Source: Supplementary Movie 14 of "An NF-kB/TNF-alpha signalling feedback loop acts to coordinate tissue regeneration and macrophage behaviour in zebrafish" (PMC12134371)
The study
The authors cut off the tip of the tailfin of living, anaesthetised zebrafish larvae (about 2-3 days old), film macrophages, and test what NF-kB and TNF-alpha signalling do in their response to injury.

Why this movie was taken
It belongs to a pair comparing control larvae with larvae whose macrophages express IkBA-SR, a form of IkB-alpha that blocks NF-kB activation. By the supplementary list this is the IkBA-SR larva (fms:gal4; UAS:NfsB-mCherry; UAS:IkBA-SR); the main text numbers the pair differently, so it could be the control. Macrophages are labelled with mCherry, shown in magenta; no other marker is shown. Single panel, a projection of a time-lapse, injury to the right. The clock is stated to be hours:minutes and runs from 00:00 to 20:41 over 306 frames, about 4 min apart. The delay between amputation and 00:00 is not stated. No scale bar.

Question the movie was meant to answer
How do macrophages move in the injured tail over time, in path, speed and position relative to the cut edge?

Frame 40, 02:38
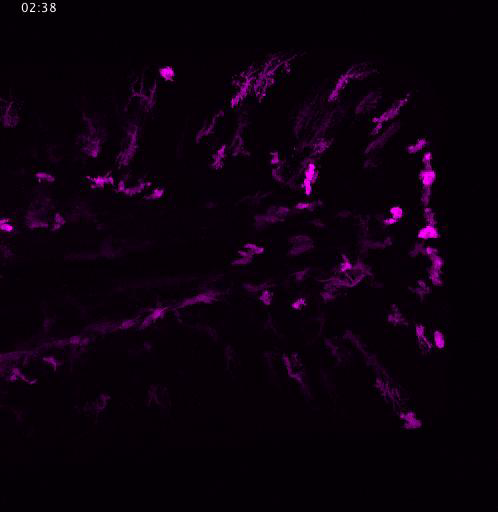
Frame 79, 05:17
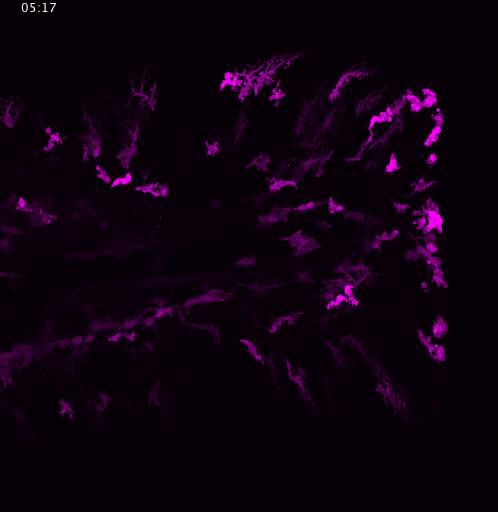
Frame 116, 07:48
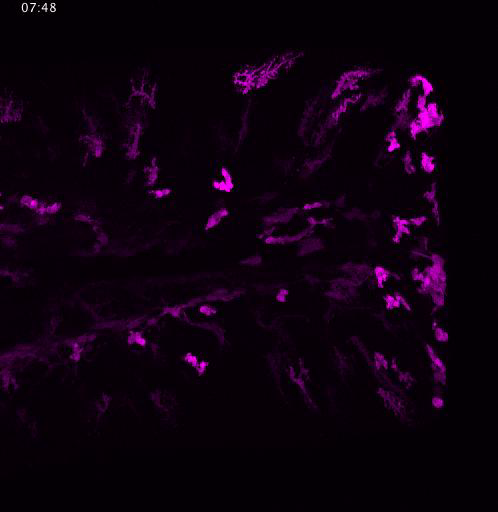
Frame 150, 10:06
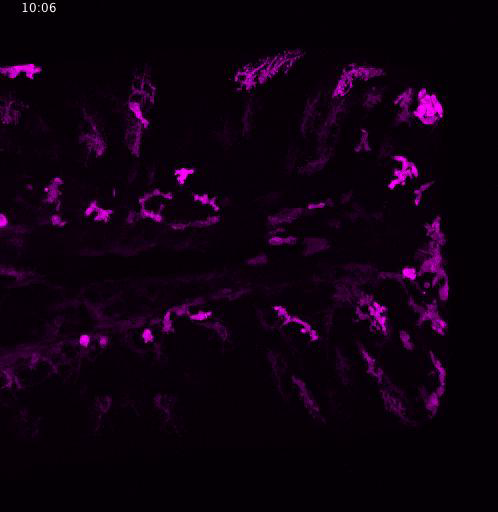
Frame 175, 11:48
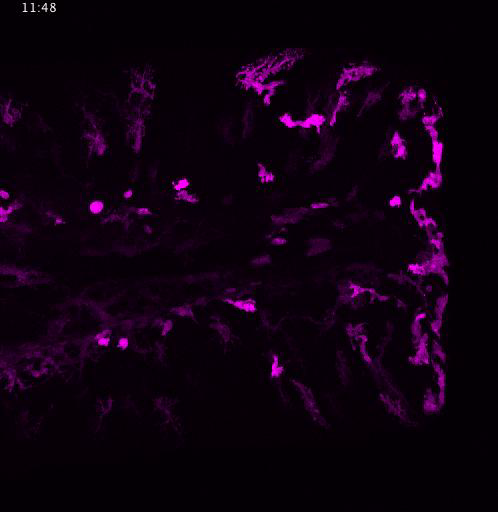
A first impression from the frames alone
A fixed body over the axis brightens briefly at least twice early on, then keeps its signal after a macrophage docks late. Seen: the dim rhomboid body keeps its place all movie. In the sampled frames it is brighter at about 01:45-02:18 and again at 05:17, and is dim again by 02:38 and 05:54. At about 17:54-18:10 the star-shaped macrophage above the axis moves onto it. No separate armed cell is seen there afterward, and the body stays brighter to 20:41 as two parallel slabs that follow its older outline. Inference: macrophages probably visited and left before, but the last one stayed for over 2.5 h, losing its arms and taking the target's shape. It may have wrapped or engulfed the body, wedged between flat cells or muscle fibres, or passed mCherry to it. Known from other work: some macrophages dwell at injured larval muscle, so this could be a local niche. Brightening from focus or expression is less likely because it coincides with an arrival.

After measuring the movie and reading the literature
A roaming macrophage parks and goes still
In one injured zebrafish tail, macrophages passed over or against a fixed, faintly glowing body five times and moved on within about half an hour, but a sixth arrived late, settled half on and half beside it, pulled in its arms and stayed almost motionless for nearly three hours, to the end of the movie.

Three things cannot be tested here: depth, because only a projection is available; the identity of the body, because there is one marker; and dependence on injury or NF-kB block, because the control S13 lasts about two hours. What follows is one body in one larva.

Over the axis of the stump lies a dim, angular body that drifts with the tissue like three other static cells. The first reader saw it brighten twice and then keep its signal after a late arrival. The event is there, but the details change.

The early 'brightenings' are other cells. Bright motile macrophages slide over or against the body and leave. A drift-corrected trace finds five such overlaps (frames 12-14, 20-23, 27-30, 35-37, 75-81) plus a graze at 109-112, and the signal falls back each time. A small lasting gain is not excluded: the early baseline rise exceeds that of two of three neighbours, although most of it came before the first overlap.

The sixth overlap is different. At about 17:50 a macrophage drops from above, settles at the upper-left edge, spreads along the lower edge and loses its last arm by about frame 278. Mean signal goes from 20.9 to 64.6 and stays up for 43 frames, about 2 h 55 min, until the movie ends. The cell is as still as a fixed landmark: mask overlap 0.84 across 15 frames, against 0.30 across one frame for ventral macrophages, measured at a higher threshold. The added signal is nearly flat in a local box.

It did not simply take the target's shape: just over half of its area lies outside the old outline. Partial wrapping fits, and so does a cell lying flat at another depth. Two measurements do not suit a plain resting cell: uncovered body pixels brighten from 38 to 49, and a larger box rises from 30k to 39k. Blur may explain the first; transfer of mCherry is unlikely but not excluded.

Parking is not unique to this body. An axial slab sat beside it from about frame 113 to 225, and a scan finds other long-stay sites. An uninjured larva has similar angular bodies, so this may be normal anatomy. The muscle-niche idea has no marker, and the cut was posterior to the notochord.

Fig. 6 and the text report speed and directionality over four hours, not this. Late persistence of macrophages in this fin is known (PMC5596562). What remains new is a single, unresolved case of arrest.

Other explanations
These overlap, so they do not sum to 1. 1) The body itself switches on or comes into focus (~3%): a cell visibly arrives, and other static cells do not step up then (left 15.5 -> 16.1; upper 55.9 -> 37.9 as its overlying macrophage leaves; bright 60.2 -> 50.4). 2) mCherry transfer into the body (~7%): for it, uncovered body pixels rise 38 -> 49, the larger-box sum rises late and the body's early rise was large; against it, local-box sum nearly flat, lobes extend outside the outline, blur from adjacent bright lobes could give the rise, and baseline fell (41.0 -> 37.5) after the 75-81 visit. 3) Partial wrapping or engulfment (~15%): lobes along upper-left and lower edges with a dimmer region between; needs z. 4) Muscle-injury niche dwelling (~7%): no muscle or stem-cell marker, and Methods place the cut posterior to the notochord. 5) Dying macrophage (~10%): stillness fits; no rounding, fragmentation or signal loss in 2.9 h. 6) Chance stop at another depth (~40%, a form of the best explanation): macrophages park elsewhere too, including an axial slab just beside this body at frames ~113-225 that is gone by 241.

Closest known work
Nearest opened: PMC5596562 (passages): tnfa-negative macrophages stay in the amputated larval fin to 3 dpa. Same: late persistence in this wound. Differs: a population count. What is left as new is only one cell's arrest beside one fixed body. PMC6413720 (opened, passages): peripheral and CHT macrophages differ in motility before and after tail amputation; no docking passage found. PMC12608090 (opened, passages): same fms:mCherry driver; macrophages leave needlestick muscle injury by 24 hpi in wild type, persist in tert mutants. PMC4920144 (opened, passages): transient leukocyte infiltration of wounded larval muscle. PMC10997200 (opened, passages): csf1ra:eGFP labels xanthophores. Not opened: Ratnayake 2021 on macrophages as a transient muscle stem cell niche (cited in PMC12608090, PMC8713984), the closest idea to the first reader's niche; Uderhardt 2019 on cloaking of microlesions (cited in PMC8648768).

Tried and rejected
Drift: tracked and corrected, shared by landmarks. Global gain, bleaching or focus as cause of the late step: absent from other static cells. Saturation: not reached after spreading. Lasting label from early visits: not clearly present, but not excluded; the early rise exceeds two of three neighbours in a fixed box, though most of it precedes the first overlap in the tracked box. Uniqueness: rejected; a scan for newly arrived signal staying at least 38 frames finds many sites, mostly at the wound edge or slowly drifting static cells, and some interior ones.

